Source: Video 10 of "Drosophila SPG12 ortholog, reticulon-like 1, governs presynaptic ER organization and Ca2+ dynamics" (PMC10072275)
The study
The authors remove Rtnl1, an ER-shaping protein related to human RTN2 (a Hereditary Spastic Paraplegia gene), and examine the ER and calcium in presynaptic terminals of third-instar larvae.

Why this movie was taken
It is the Rtnl1 mutant half of a pair with a wild-type movie, shown at comparable brightness. The larva is dissected, the cut nerve is drawn into a pipette and stimulated at 40 Hz, and Type Ib boutons on muscle 1 are filmed live by widefield microscopy. Genotype: Rtnl1[18], a null allele. Green is GCaMP6-210 inside the ER lumen of the Ib motor neuron, brighter when ER calcium rises. Magenta is the ER membrane marker tdTom::Sec61β, although little or none is visible in the two frames checked. Single panel; the printed clock is in seconds (00:00 to 00:39), about 10 frames per second; the word STIM marks the stimulation period. Scale bar 10 µm.

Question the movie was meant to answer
Does the ER calcium signal in these mutant boutons change when the nerve is stimulated, and if so in what direction, when and for how long?

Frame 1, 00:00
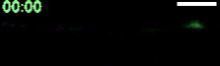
The motor neuron is at rest, and its terminal on muscle 1 holds only a weak ER calcium signal. GCaMP6-210 fills the lumen of the axonal ER, a continuous network of fine tubules running through the Ib boutons. It barely shows along most of the branch and stands out in one swelling about 5 µm across, a plausible size for a single Ib bouton. STIM is not displayed, and because the nerve is cut, no central motor commands should be reaching the terminal.

In working terminals, action potentials open presynaptic calcium channels, and the calcium that enters triggers transmitter release. The ER can take up some of this calcium through the SERCA pump, raising lumenal calcium, or release it through ryanodine or IP3 receptors, lowering it. The 40 Hz train will test which flux dominates when Rtnl1, which helps curve and shape ER tubules, is missing.

The low signal could mean little ER in these boutons, low lumenal calcium, or little sensor; a single frame cannot separate these, and Sec61β is too faint here to gauge ER amount. The brighter bouton probably contains more ER or simply lies in better focus. This frame is the baseline for judging any response.

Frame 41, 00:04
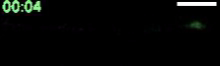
The resting terminal shows no abrupt ER calcium event, but its sensor signal sinks steadily. STIM is still not displayed. GCaMP6-210 stays concentrated in the same bouton and loses about a sixth of its brightness over these four seconds, and the stretch of branch nearest that bouton fades in the same smooth way. There is no step down or rebound of the kind a release or uptake event would give.

The Sec61β-like signal in the bright bouton fades too, though less. That marker does not report calcium, so a shared decline points mainly to photobleaching or focus settling once illumination starts, rather than to the lumen emptying. Some real calcium loss cannot be excluded, because GCaMP6-210 falls more. At rest, SERCA uptake is probably balancing a slow leak out of the ER, but this sloping signal cannot show how fast either flux runs. Any response to the nerve train will have to be judged against the level reached just before it, not against the first moments.

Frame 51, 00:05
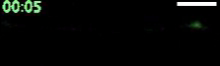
The motor neuron is still at rest, and its ER calcium shows no net change over this further second. STIM is not displayed. GCaMP6-210 remains concentrated in the one bouton, where the early fading has levelled off: brightness wavers from moment to moment without rising or falling consistently. A decline that slows to a plateau with no change in activity fits bleaching or focus settling better than continuing ER calcium loss.

Faint patches along the rest of the branch flicker within a few tenths of a second, but they keep to the same few stretches of one line. Those stretches are probably dimmer boutons or the axon between them, holding ER whose signal sits near the detection limit. Their flicker is too brief and too close to noise to read as calcium release and refilling.

The dim boutons could therefore hide small ER calcium changes, and this baseline is most trustworthy in the bright bouton. Whether the mutant ER takes up or releases calcium during activity remains untested until the train begins.

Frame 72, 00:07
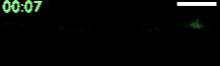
The terminal is still unstimulated, and its ER calcium has not visibly changed in these two seconds. STIM is not displayed, and GCaMP6-210 in the bright bouton fluctuates around the same level, so the fading of the first seconds has not resumed.

The bright bouton's outline shifts from one moment to the next. ER tubules can extend and slide within seconds, but these shifts reverse too quickly and sit too close to the noise to count as ER remodelling.

The faint stretches along the branch persist in their places. If they are dimmer boutons, they contain ER that could still reveal a calcium rise during the train, whereas a fall in any one of them would be hard to see moment by moment and would need several seconds of signal to recognise.

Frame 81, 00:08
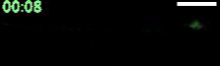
The terminal remains at rest, and its ER calcium shows no sustained change over this second. STIM is still not displayed. GCaMP6-210 in the bright bouton wavers and ends slightly more compact, but that difference is within the flicker between moments, so it gives no evidence of calcium leaving the ER.

The two markers are shared unevenly along the branch. The stretches farther from the bright bouton carry more of the membrane marker Sec61β than of GCaMP6-210, while the stretch nearest that bouton has usually carried at least as much of the lumenal sensor. ER membrane therefore seems to extend along the branch even where the lumenal sensor hardly registers. Those boutons would contain ER with low lumenal calcium, little sensor, or both, rather than lacking ER altogether. A rise in GCaMP6-210 there during the train would show that this ER can take up calcium without Rtnl1.

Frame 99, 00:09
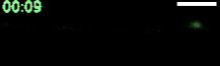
The motor neuron is still unstimulated, and its terminal shows no sustained change in ER calcium over this interval. STIM is not displayed, and GCaMP6-210 in the bright bouton fluctuates without a trend, ending close to where it began. After the early fading, about five seconds without a clear release or refilling event suggest that resting ER calcium in this bouton is stable on this timescale, though small or very brief fluxes would be lost in the flicker.

The stretch nearest the bright bouton briefly shows a more even mix of GCaMP6-210 and Sec61β, mostly because the membrane marker flickers up there. At this signal level, the mix at any one moment says little about how much calcium the ER holds. The same stretches do keep reappearing, which still fits ER running through the dim boutons.

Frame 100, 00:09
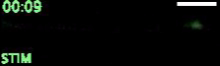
The 40 Hz train has just begun: STIM is now displayed, so action potentials should be reaching the terminal every 25 ms. The ER has not visibly responded yet. GCaMP6-210 in the bright bouton keeps about the same level, and its slightly more drawn-out outline is within the earlier flicker. The dim stretches along the branch, including the faint patches farthest from that bouton, are still at the detection limit.

If the spikes are invading the boutons, cytosolic calcium is probably rising already, but this lumenal sensor cannot show it. From here the lumen could go either way. SERCA could pump entering calcium into the ER, and in other work on fly motor terminals that rise peaks five or more seconds after stimulation; alternatively, calcium entry could open release channels, and brief sharp decreases were seen in about a tenth of nerves [PMC7438849]. Only the first few spikes can have arrived, so the lack of change argues for neither direction.

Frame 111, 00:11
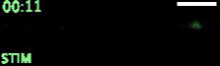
The ER in the bright bouton begins to lose lumenal signal at the end of this interval, about a second into the train, when roughly 40 action potentials should have reached the terminal. GCaMP6-210 forms a brighter core for a moment just after the train starts, holds close to its resting level for most of a second, then slips below it in the last few tenths of a second. The dim stretches along the branch have, on average, also begun to sink slightly.

A fall is the opposite of what SERCA uptake would give. It is the direction expected if calcium entering with the spikes opens ryanodine or IP3 receptors and calcium leaves the lumen faster than SERCA returns it. The drop is still small enough to sit near the edge of the resting flicker, so its persistence has to decide whether it is a response. The bouton stays in place, so movement is unlikely to account for it.

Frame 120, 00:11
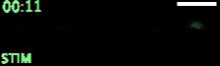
The ER is losing lumenal calcium signal while the nerve is being driven. GCaMP6-210 in the bright bouton drops within a few tenths of a second and averages about a fifth to a quarter below its pre-train level through the second half of the train, dipping lowest around 00:11, one to two seconds after STIM appeared. A momentary flash interrupts the fall but does not undo it. The tail toward the branch fades, and so do the stretch nearest the bouton and the farthest stretch, so the change is not confined to one swelling.

The bouton does not shift, and the Sec61β signal falls much less, which makes movement or defocus a poor explanation. Its timing also shows that the spikes are reaching the terminal. The simplest reading is net ER calcium release: calcium entry probably opens ryanodine or IP3 receptors, and efflux outruns SERCA. There is one serious alternative. Fly boutons acidify by about 0.1 pH unit over a second or so during fast 2 s trains [PMC4282566], and GCaMP sensors dim in acid, so part of this fall could be pH.

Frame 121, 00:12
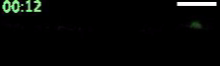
The 40 Hz train is over: STIM is no longer displayed, so the terminal has received about two seconds of drive, or some 80 action potentials if every pulse worked. Its ER ends the train depleted of lumenal signal. GCaMP6-210 in the bright bouton is about a quarter below its level just before the train, essentially where it was a moment ago, and the nearest and farthest stretches of branch are also at their dimmest so far.

Spike-driven calcium entry should now have stopped, and cytosolic calcium is probably falling as pumps and mitochondria clear it. If release channels were held open by that calcium, they should now close and let SERCA refill the lumen. In other work on fly motor terminals, a sharp lumenal decrease was followed either by a quick return to baseline or by a slow rise above it [PMC7438849]. The next seconds will show whether the ER without Rtnl1 refills, and whether it goes on to gain calcium.

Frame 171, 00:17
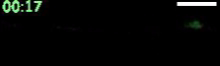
The ER refills over the five seconds after the train. GCaMP6-210 in the bright bouton stays at its low point until about 00:13, then climbs, regaining roughly half the loss by about 00:14 to 00:15 and coming within a tenth of its pre-train level by 00:17. The bouton looks broader and its tail toward the branch returns, which is the recovering lumenal signal rather than a gain above rest. The branch stretches also brighten on average from their low, though each still flickers strongly.

This is the time course expected if release channels close once spiking stops and SERCA pumps calcium back into the lumen. Recovery from acidification could contribute, but after fast trains bouton pH has been reported to recover with a time constant near 11 s [PMC4282566], somewhat slower than this. Sec61β shows no matching recovery, so refocusing does not explain it. The mutant ER has thus emptied partly and refilled, with no rise above the resting level yet.

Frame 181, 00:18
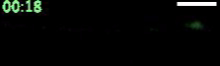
The bright bouton's ER has recovered most of the signal it lost and now holds steady, about six seconds after the train. GCaMP6-210 wavers around a level slightly below that just before stimulation. Sec61β is also slightly below its own earlier level, so the remaining shortfall could be bleaching or a little focus drift rather than calcium still missing from the lumen. The tail toward the nearest stretch of branch drops out briefly and returns, within its usual flicker.

That nearest stretch shows faint GCaMP6-210 midway through the interval and again at its end, but not continuously, much as at rest.

Cytosolic calcium has probably fallen close to its resting level by now. With release channels shut and little extra calcium to pump, SERCA uptake and leak would be close to balance, giving the level signal seen here. There is still no sign of the lumen filling beyond its starting point.

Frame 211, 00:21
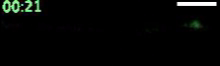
The bright bouton's ER stays close to its refilled level about nine seconds after the train, without a further net rise. GCaMP6-210 is strongest just after 00:18, weakens and narrows through 00:19, then recovers by 00:21 to about its pre-train level. Because that dip reverses and is far shallower than the fall during the train, it is not evidence of a second release.

A fast partial emptying, refilling over a few seconds and then a pause fit release channels that open only while spikes bring calcium in, with SERCA afterwards returning the lumen to its set point. In normal fly terminals the lumen usually goes on to overfill, peaking five or more seconds after stimulation [PMC7438849]; no clear overfilling is visible here yet.

The nearest stretch of branch loses its faint GCaMP6-210 signal for most of 00:19 to 00:20 and shows a trace again at 00:21, and the farther stretches show no sustained rise. Their on-off behaviour resembles the resting flicker.

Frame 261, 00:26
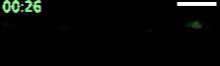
The bright bouton's ER completes its recovery: GCaMP6-210 averages its pre-train level by 00:24 to 00:26, about 14 seconds after the train. The bouton stays broad through 00:24, narrows at 00:25 and widens again toward the nearest stretch by 00:26, all within the usual flicker. At 00:26 its core briefly shows a more even mix of GCaMP6-210 and Sec61β, which is one moment and not a sign of calcium leaving.

Sec61β has not climbed back in the same way, so relative to the membrane marker the lumenal signal is edging upward. SERCA may therefore be filling the ER slightly past its starting point, though uneven bleaching of the two markers could give the same small divergence.

The nearest stretch shows faint GCaMP6-210 at 00:22, loses it by 00:25 and regains it at 00:26, and the farthest shows a brief trace at 00:26. Averaged along the branch, the dim stretches too are back near their pre-train level, so the refilling seems to involve the whole terminal.

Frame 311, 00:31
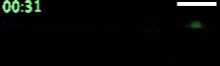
The bright bouton's ER rises slowly past its pre-train level. GCaMP6-210 is near that level through 00:27, then from about 00:28 averages a few percent above it, reaching almost a tenth above by 00:30 to 00:31, about 19 seconds after the train. The even mix with Sec61β at 00:26 does not persist, so it was flicker.

A rise this late and slow is in the direction of continued SERCA uptake, and in other fly terminals lumenal calcium also keeps changing for many seconds after stimulation [PMC7438849]. The gain is small, however. Sec61β brightens slightly over the same seconds, so part of it is probably a focus shift, and the sensor is still dimmer than in the first second of the recording. It should be held as a weak possible overfilling, unlike the fall during the train, which is well outside the flicker.

The nearest stretch loses its GCaMP6-210 trace from about 00:27 to 00:29 and regains it by 00:30 to 00:31, repeating its on-off behaviour, and no clear rise stands out in the farther stretches.

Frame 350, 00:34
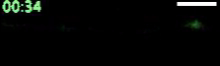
The bright bouton's ER holds its small gain about 22 seconds after the train. GCaMP6-210 averages roughly a tenth above its level just before stimulation, while Sec61β is back only to about its own pre-train level, so the excess is not wholly a focus effect. Around 00:33 the side of the bouton facing away from the branch shows a more even mix of the two markers, but the sensor dominates again by 00:34; that reversal is too quick and patchy to be the lumen emptying and refilling.

The nearest stretch fades, returns faintly and fades again, as at rest. A farther stretch, mostly neutral until now, shows a trace of GCaMP6-210 only at 00:34, which is probably flicker.

If SERCA has overfilled this ER, leak is not yet draining it visibly, which is plausible because lumenal calcium in fly terminals can take minutes to return to rest [PMC7438849]. Different bleaching rates of the two markers remain an alternative for so small an excess.

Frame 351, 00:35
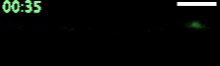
The bright bouton's ER shows no sustained calcium change from one moment to the next, about 23 seconds after the train. GCaMP6-210 is momentarily a little brighter, and the bouton's slightly flatter outline is within its usual flicker, so the lumen is neither visibly draining nor being topped up.

The farther stretch that showed a trace of GCaMP6-210 at 00:34 has already lost it, leaving only faint, neutral signal along the branch. A store filled by SERCA should not empty in a tenth of a second with no further spikes, so this supports reading that patch as flicker. The stretch nearest the bright bouton is equally faint and neutral.

The small excess over the pre-train level therefore stands as it was: a slow, weak gain that followed the refilling, not yet separable from uneven bleaching of the two markers.

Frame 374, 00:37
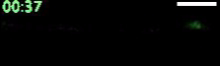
The bright bouton's ER keeps its slightly raised signal about 25 seconds after the train. GCaMP6-210 stays about a tenth above the pre-train level through most of the interval, spreads briefly toward the branch late in 00:36, then ends slightly dimmer and more compact at 00:37. That last dip follows a momentary widening and is no larger than ordinary flicker, so it cannot be called a return to baseline.

The nearest stretch shows repeated traces of GCaMP6-210 from 00:35 to 00:36, and the farthest shows one around 00:36; both are faint again by 00:37. Each trace alone looks like the resting flicker, but averaged over these seconds the branch is somewhat brighter in GCaMP6-210 than before the train, while its Sec61β is not. A slow, slight lumenal gain may therefore extend along the terminal. With no spikes arriving, it would have to come from SERCA working against a small leak; unequal bleaching of the two markers could also produce it.

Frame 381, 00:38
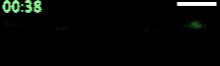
The bright bouton's ER still holds its lumenal signal about 26 seconds after the train, close to a tenth above the pre-train level. The dip at 00:37 reverses almost at once: GCaMP6-210 brightens and its tail toward the rest of the branch returns within a few tenths of a second, then the bouton settles near its recent level by 00:38. With no spikes driving calcium entry, so quick a recovery is better explained by flicker than by the ER emptying and SERCA refilling it.

The contrast with the train is useful here. The fall then developed within about a second, lasted beyond the end of STIM and took several seconds to recover, in the branch as well as in this bouton; this dip does none of those things.

The nearest stretch carries a faint GCaMP6-210 trace through much of this second, and the farther stretches remain faint.

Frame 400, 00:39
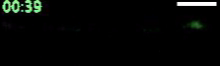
The terminal ends the recording with a lumenal signal slightly above its pre-train level, about 27 seconds after the train. In the bright bouton, GCaMP6-210 dims slightly and mixes more evenly with Sec61β early in 00:39, then regains dominance within a second, so its lumen shows neither steady draining nor refilling now. Brief GCaMP6-210 traces continue in the nearest stretch and a farther one.

Over the whole movie, the ER without Rtnl1 lost about a quarter of its GCaMP6-210 signal in the bright bouton during the train, regained most of it within about five to six seconds and then crept up to about a tenth above its pre-train level. The branch followed the same course more noisily. Net calcium release followed by SERCA refilling explains this most simply, with acidification of the bouton a possible contributor to the fall. The late gain is weak, because it does not exceed the sensor's level in the first second of the recording, and uneven bleaching could account for it.

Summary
The presynaptic ER runs through the Ib boutons as a lumenal network. Spikes open calcium channels; SERCA can pump entering calcium into the ER, while ryanodine or IP3 receptors can release it. In fly terminals lumenal calcium usually rises slowly, peaking five or more seconds after stimulation, but about a tenth of nerves show a small, sharp decrease [PMC7438849].

In this Rtnl1-null terminal, GCaMP6-210 is concentrated in one bouton, with dimmer ER along the branch. Its signal fades over the first four seconds together with Sec61β, probably from bleaching or focus settling, and is then flat until the train (STIM from 00:09, gone by 00:12, about 80 pulses).

About a second into the train the lumenal signal falls, to about a quarter below its pre-train level in the bright bouton. It stays low until about 00:13, returns to within a tenth of the pre-train level by 00:17 and reaches it by about 00:25. From about 00:28 it sits roughly a tenth above.

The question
Yes, the ER calcium signal changes. It first goes down, starting about 00:11 and lowest at about 00:11 to 00:12, with most of the loss recovered in five to six seconds. The nearest and farthest stretches of branch fall too. The fall is much larger than any comparable change outside the train, the bouton does not move, and Sec61β changes far less. The brighter version of the same recording shows it as a 12 to 15% fall with Sec61β down only about 3%, so its exact size depends on display scaling.

The simplest cause is net calcium release followed by SERCA refilling. Nothing here identifies the channel, and acidification may contribute: fast trains acidify fly boutons by about 0.1 pH unit [PMC4282566], which dims GCaMP.

A small late rise is possible but weak, because it does not exceed the first second and the markers may bleach unequally. In the paired wild-type Ib movie, the four main boutons rise by about a third during the train and to about 1.5 to 1.9 times their pre-train level later, with no dip. This mutant terminal's rise is therefore much smaller, though this compares one recording of each.

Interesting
1. The mutant ER dips where the paired wild-type Ib ER rises. The mutant Is movie also dips, by about a quarter to a third, then recovers; the wild-type Is movie shows a smaller, brief dip before a large rise. Release may therefore happen in both genotypes and be outweighed by uptake in the wild type. I am fairly confident of the dip, less of this cause. Blocking ryanodine receptors, IP3 receptors or SERCA in turn, with a lumenal pH control, would test it.

2. One bouton carries far more GCaMP6-210 signal than the rest of its branch. Its ER may be larger or hold more calcium, or the bouton may have more sensor or better focus. Confocal stacks with a calcium-insensitive lumenal marker, followed by ionomycin calibration, would separate these.

3. Sec61β outlines ER along the whole branch in the brighter version, while GCaMP6-210 is relatively weak far from the bright bouton. Loss of Rtnl1 partly depletes ER marker from distal motor axons [PMC5576921], so sparse ER is plausible here, but uneven sensor or lumenal calcium would look similar. Electron microscopy would measure ER amount, and photobleaching recovery would test whether the lumen is connected.

